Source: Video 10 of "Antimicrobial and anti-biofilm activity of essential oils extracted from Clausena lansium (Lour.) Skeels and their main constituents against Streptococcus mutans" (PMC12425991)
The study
The authors extract essential oils from the leaves, seeds and peels of the plant Clausena lansium, and test how the oils and their main constituents affect growth, biofilm formation and virulence gene expression in Streptococcus mutans UA159, a bacterium linked to dental caries.

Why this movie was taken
It is one of a set of time-lapse movies comparing a blank control (medium only), an untreated control (bacteria with 0.1% DMSO) and bacteria given each oil at three doses. Here S. mutans in BHI broth is treated with peel oil (EOP) at 1.00 mg/mL, the middle of its three doses. The view is a single well of a 96-well plate, in greyscale; no stain or fluorescent marker is mentioned. It was imaged on a Lionheart FX automated live cell imager at 4x, at 37°C with 5% CO2. The methods state one image every 30 min for 48 h, but the file has 72 frames (about 70 distinct) and no printed clock, so the exact time per frame is unsure. Scale bar 2000 µm.

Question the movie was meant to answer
Does S. mutans form a biofilm in the well at this dose of peel oil, and if so, when and how does it develop?

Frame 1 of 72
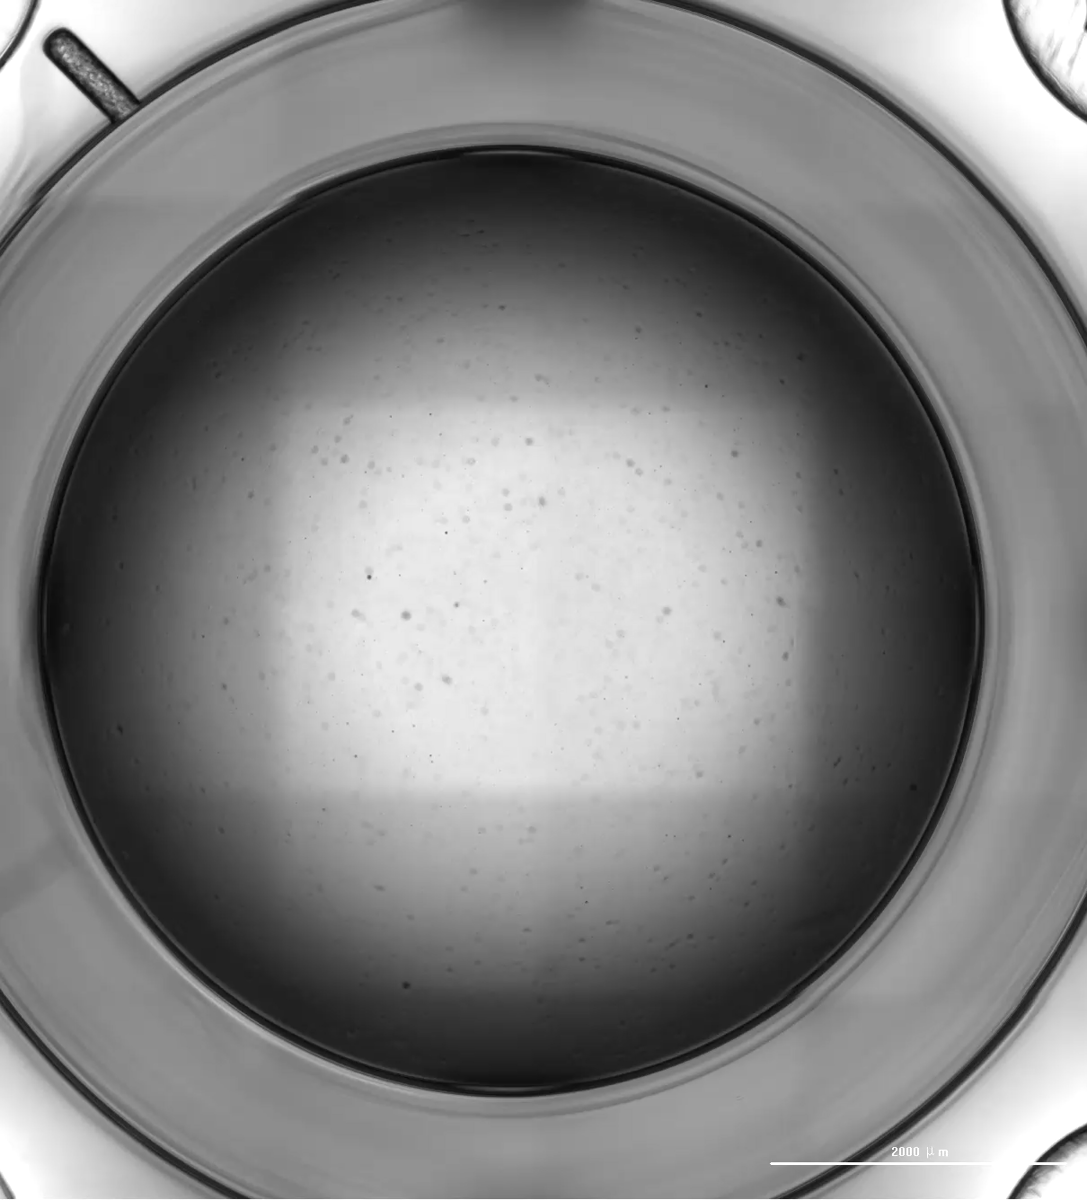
The well holds *Streptococcus mutans* UA159, a non-motile coccus that grows in chains and ferments sugars to lactic acid. In other work, its cells attach through surface adhesins such as SpaP, then divide in place into microcolonies. When sucrose is available, secreted glucosyltransferases (GtfB, C and D) build sticky glucans that bind the cells into a biofilm; without added sugar or with glucose alone, UA159 biofilms contain almost no such polysaccharide (PMC6127218). The background mentions only BHI broth, so the glucan contribution here is uncertain. Peel oil is the challenge, at a dose the authors list as the minimum inhibitory concentration. Hydrophobic plant oils often disturb bacterial membranes, and sublethal doses can also weaken adhesion or matrix production, so the oil could prevent, delay or reshape the biofilm.

At the start, the bacteria have built no visible biofilm: the floor transmits light evenly at its centre, without a mat or connected aggregates. Individual cells, about a micrometre or less across, cannot be resolved at 4x. The roughly three hundred scattered specks, tens of micrometres across, are far larger than single cells. The blank broth and the well with twice this oil dose have almost none, so neither lid condensation nor oil droplets explains them easily; clumped cells become a good candidate, although the untreated well has few at its start too. With no stain, contrast comes from absorbed, scattered or refracted light; the dark periphery is probably meniscus and tiling shading, not biomass.

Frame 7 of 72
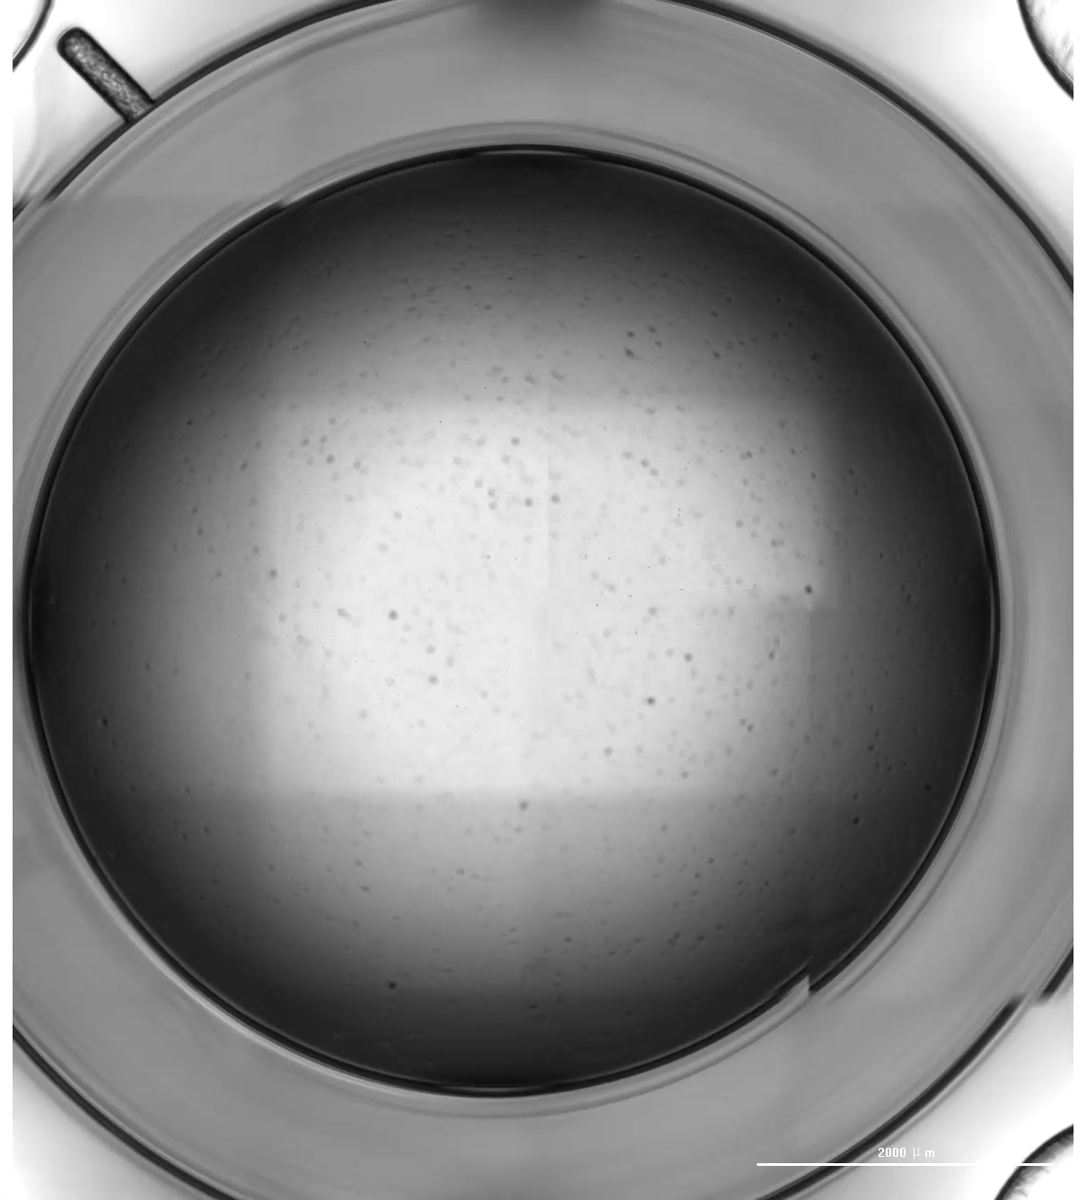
*S. mutans* has still not built a visible biofilm, roughly three to four hours in if the sampling is near the stated interval. The centre of the well transmits light as evenly as at the start, with no mat, haze or merging aggregates. In the untreated well, broth at the same frame has already clouded to less than half its starting brightness, so early growth is visible at this magnification. The bacteria here are therefore probably held back by the oil, either killed in large part or kept in a long lag, although one well per condition is thin evidence.

The population of small bodies slowly rises, from roughly 320 to 420 across most of the floor, while some tiny sharp ones vanish. Many hold their positions, so they rest on or stick to a surface rather than drift. One body, absent at the start, appears by about frame 5 and is already darker than its neighbours at about 45 µm. A founder cell or small chain dividing in place would look like this; a settling particle is still possible. The new steps at the right are tile misalignment, not biomass.

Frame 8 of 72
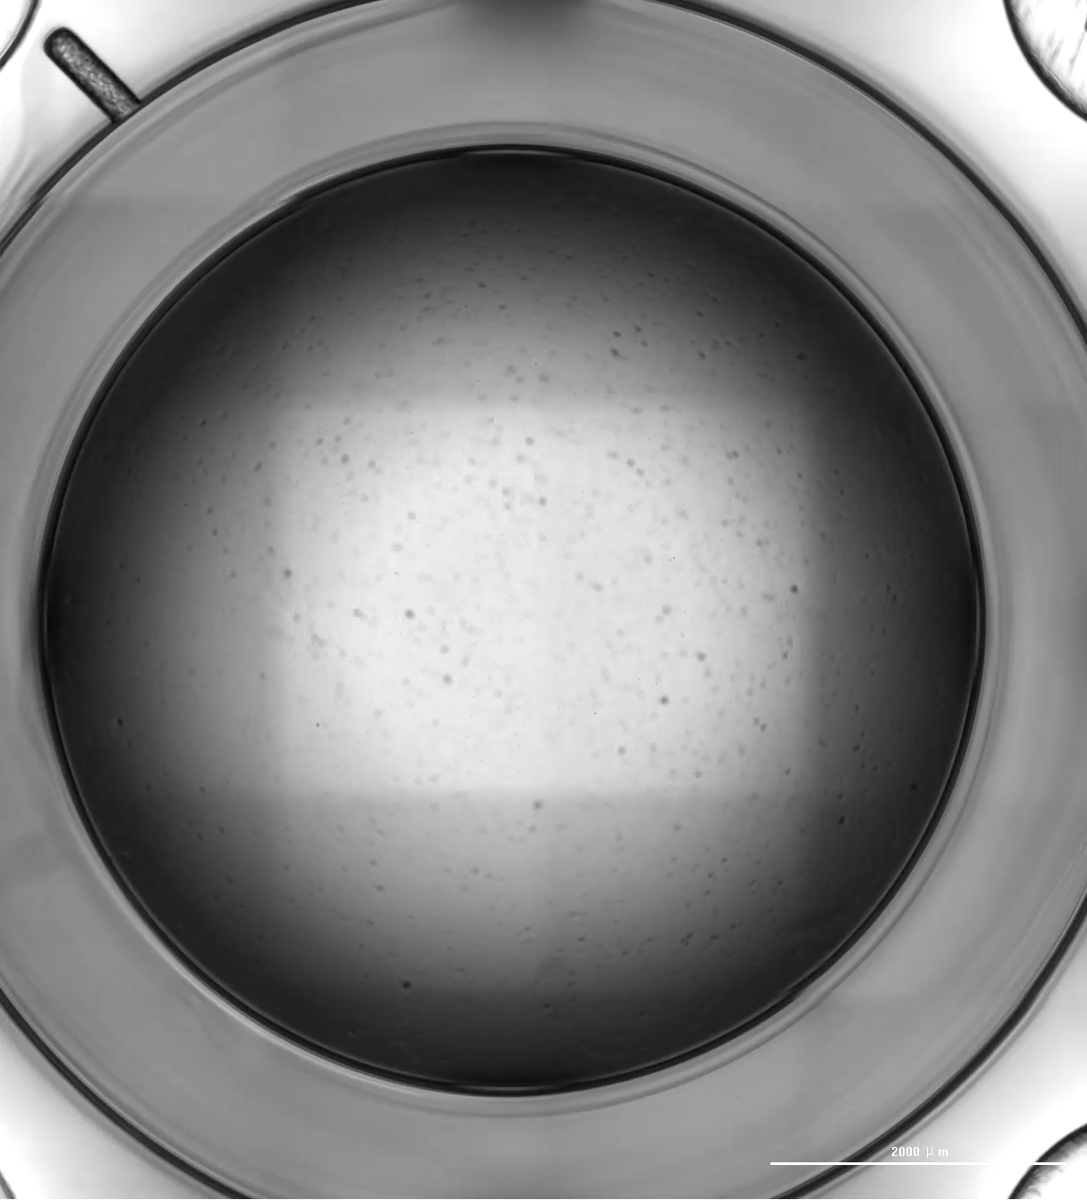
*S. mutans* has not visibly advanced toward a biofilm over this single interval: the well centre still transmits light evenly, with no haze, mat or joined aggregates. In other work, UA159 in plain BHI doubles in about 1.8 hours (PMC8264796), so half an hour allows only a fraction of a doubling. The untreated well nevertheless darkens plainly between the same two frames, because its cells are already dense. The clear broth here thus points to restrained growth rather than to an insensitive view, though lag and killing cannot be told apart.

The larger specks keep the same arrangement relative to their neighbours; the apparent inward shift of the two halves of the well is only the tiles being rejoined. This supports the view that they rest on or stick to a surface. The one dark body that emerged earlier darkens a little more. Several tiny sharp specks disappear while others turn up elsewhere, so they are probably loose particles drifting in the broth, since *S. mutans* cannot swim.

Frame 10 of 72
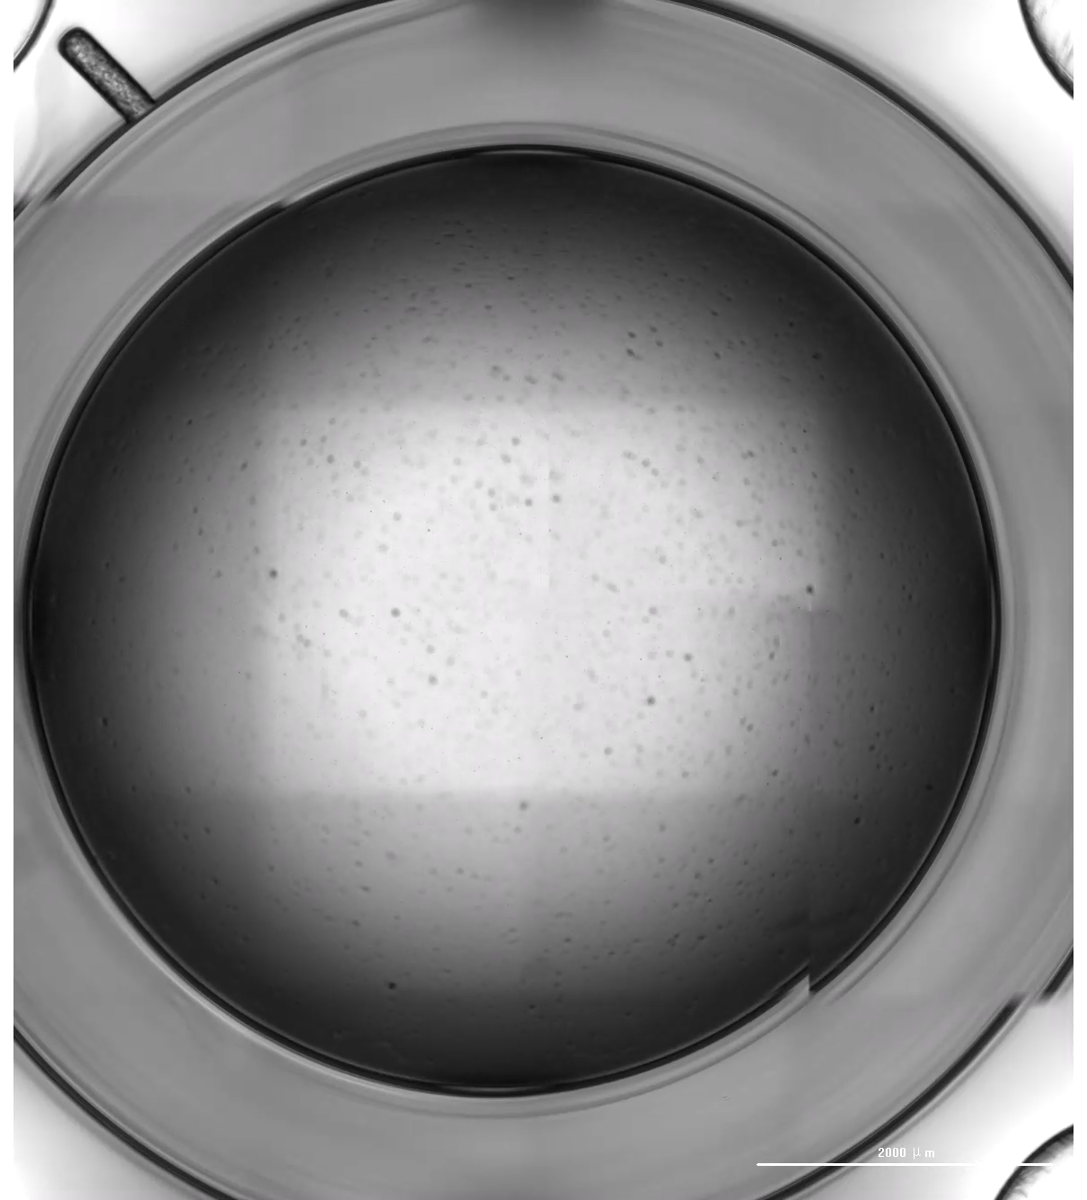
*S. mutans* still shows no connected biofilm after two more intervals, roughly an hour at the stated rate, but one compact body is growing in place. It widens from about 55 to 63 µm, and its contrast against the clear floor rises by about half. A second, smaller body in the opposite part of the floor also darkens. Steady darkening and widening at fixed sites fit microcolonies of cells that keep dividing despite the oil; a droplet slowly taking up material is less likely but not excluded.

Most other specks keep the same neighbours and about the same size, while new faint ones raise the total gradually, to roughly 520. The well centre transmits light as evenly as before, with no haze or bridges between specks; the sideways displacement and the new step near the well's edge come from tile joining. The untreated well has by now lost most of its light to dense growth, so the bulk of the population here is strongly restrained.

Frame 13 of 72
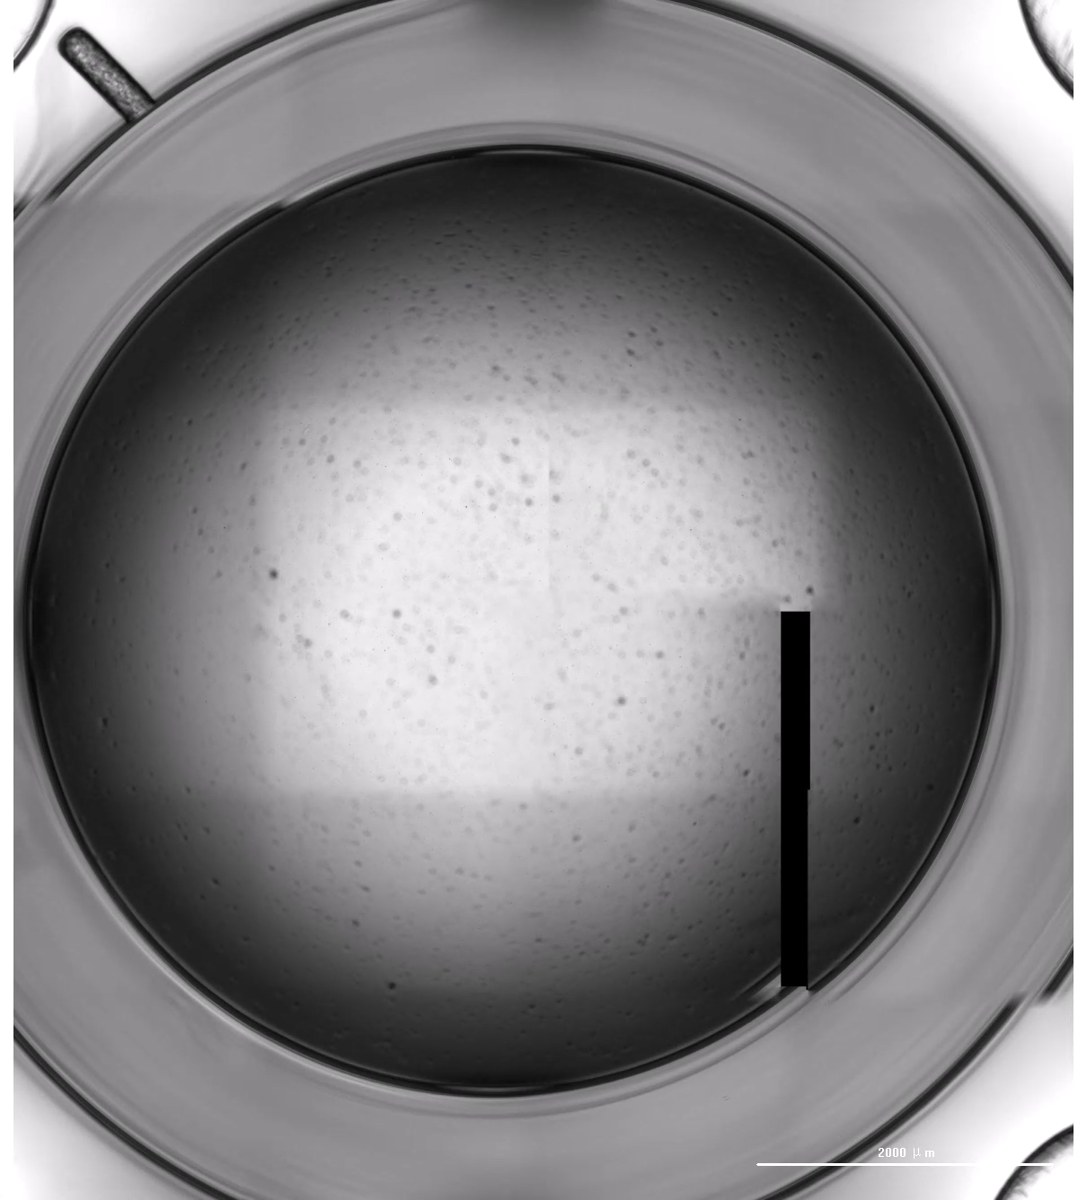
*S. mutans* still has no connected biofilm about six to eight hours in, but a few founders are growing and the floor or broth carries more small bodies. The darkest compact body widens from about 63 to 72 µm and darkens by about a third, another darkens across the floor from it, and a third becomes distinct close to the first. Faint specks keep filling in between the older ones, from roughly 520 to 620, continuing a rise that began in the first frames. The centre stays bright, with no mat or general haze. The black strip is a stitching gap that hides part of the well.

The compact dark bodies behave like microcolonies dividing in place. The many faint, blurred specks are harder to read. Neither blank broth nor the well with twice the oil shows them, which weakens plain lid condensation or oil droplets, yet most do not enlarge one by one. They may be small clumps that divided briefly and stalled. The untreated well is nearly opaque by this frame, so growth here is clearly held back, probably by the oil.

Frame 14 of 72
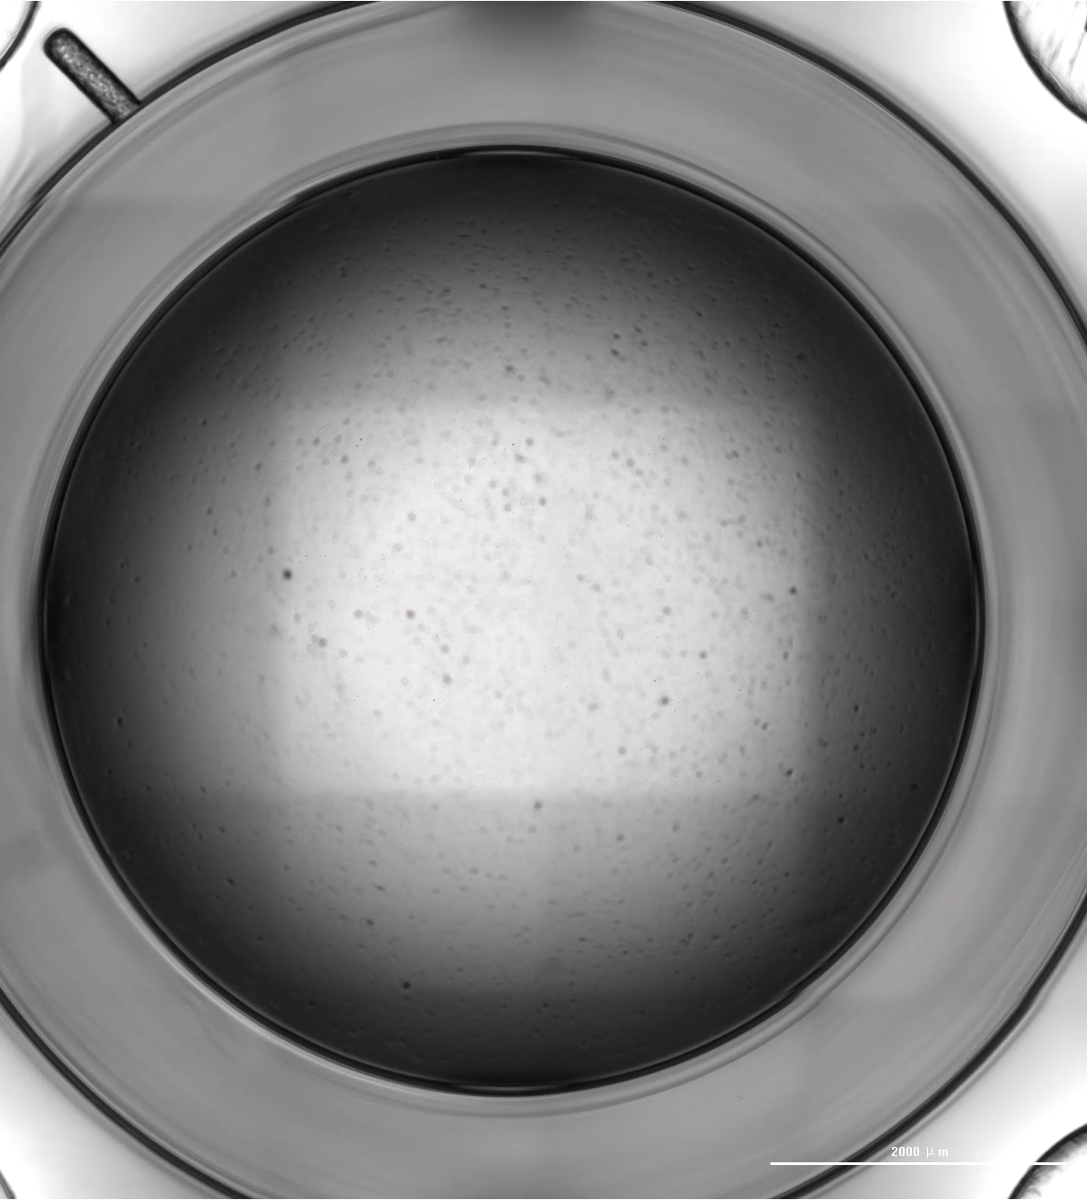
*S. mutans* has not visibly advanced toward a connected biofilm over this single interval. The faint small bodies noted at frame 13 are still there, among the same neighbours, and have neither joined nor formed a mat or haze. The darkest compact body gains a little more width and contrast, in line with its earlier slow growth. The strip of well hidden by the stitching gap is now visible and holds the same scattered bodies, so no biofilm was concealed there.

Persistence in place shows that the faint bodies are held at a surface or interface rather than drifting. Half an hour is well under one doubling, so their lack of widening does not rule out colonies. The bodies toward the well wall look drawn out along its curve, which could mean they are seen through the curved meniscus or are simply lit obliquely there. The blank well, with the same wall and meniscus, shows almost none, so condensation alone is a poor explanation. Growth at the few dark sites is probable; growth in the faint ones remains unproven.

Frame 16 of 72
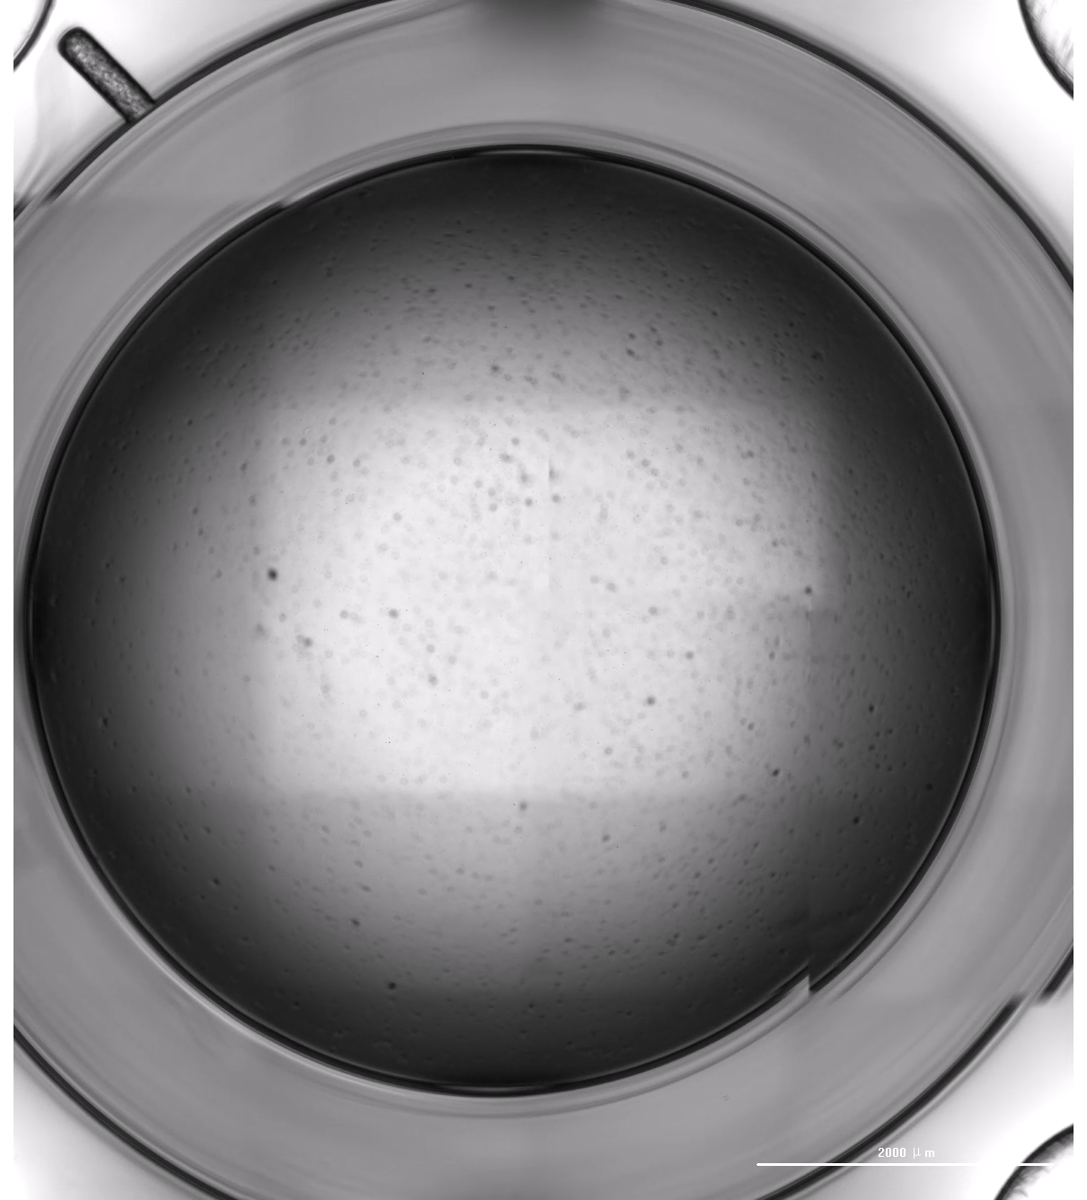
*S. mutans* still has no connected biofilm about seven to ten hours in, but its few compact founders keep enlarging. The darkest body widens from about 77 to 84 µm, and a smaller dark body beside it becomes distinct; their neighbours keep the same arrangement. The faint specks stay scattered between them without obvious widening or joining. The spreading apart of the two halves and the new steps at the well's edge are tile joining.

In two intervals a healthy cell would have managed less than one doubling, and the darkest body's gain is about a third in volume if it is compact. That is slow but real growth, as expected of cells dividing under oil stress. Most specks show no such gain and may be stalled clumps or non-living material.

The broth stays clear, while the untreated well has been nearly opaque since about frame 13. The surrounding plastic keeps the same brightness in both, so exposure adjustment is not hiding an even cloudiness. Growth is restrained, and the oil is the likely reason.

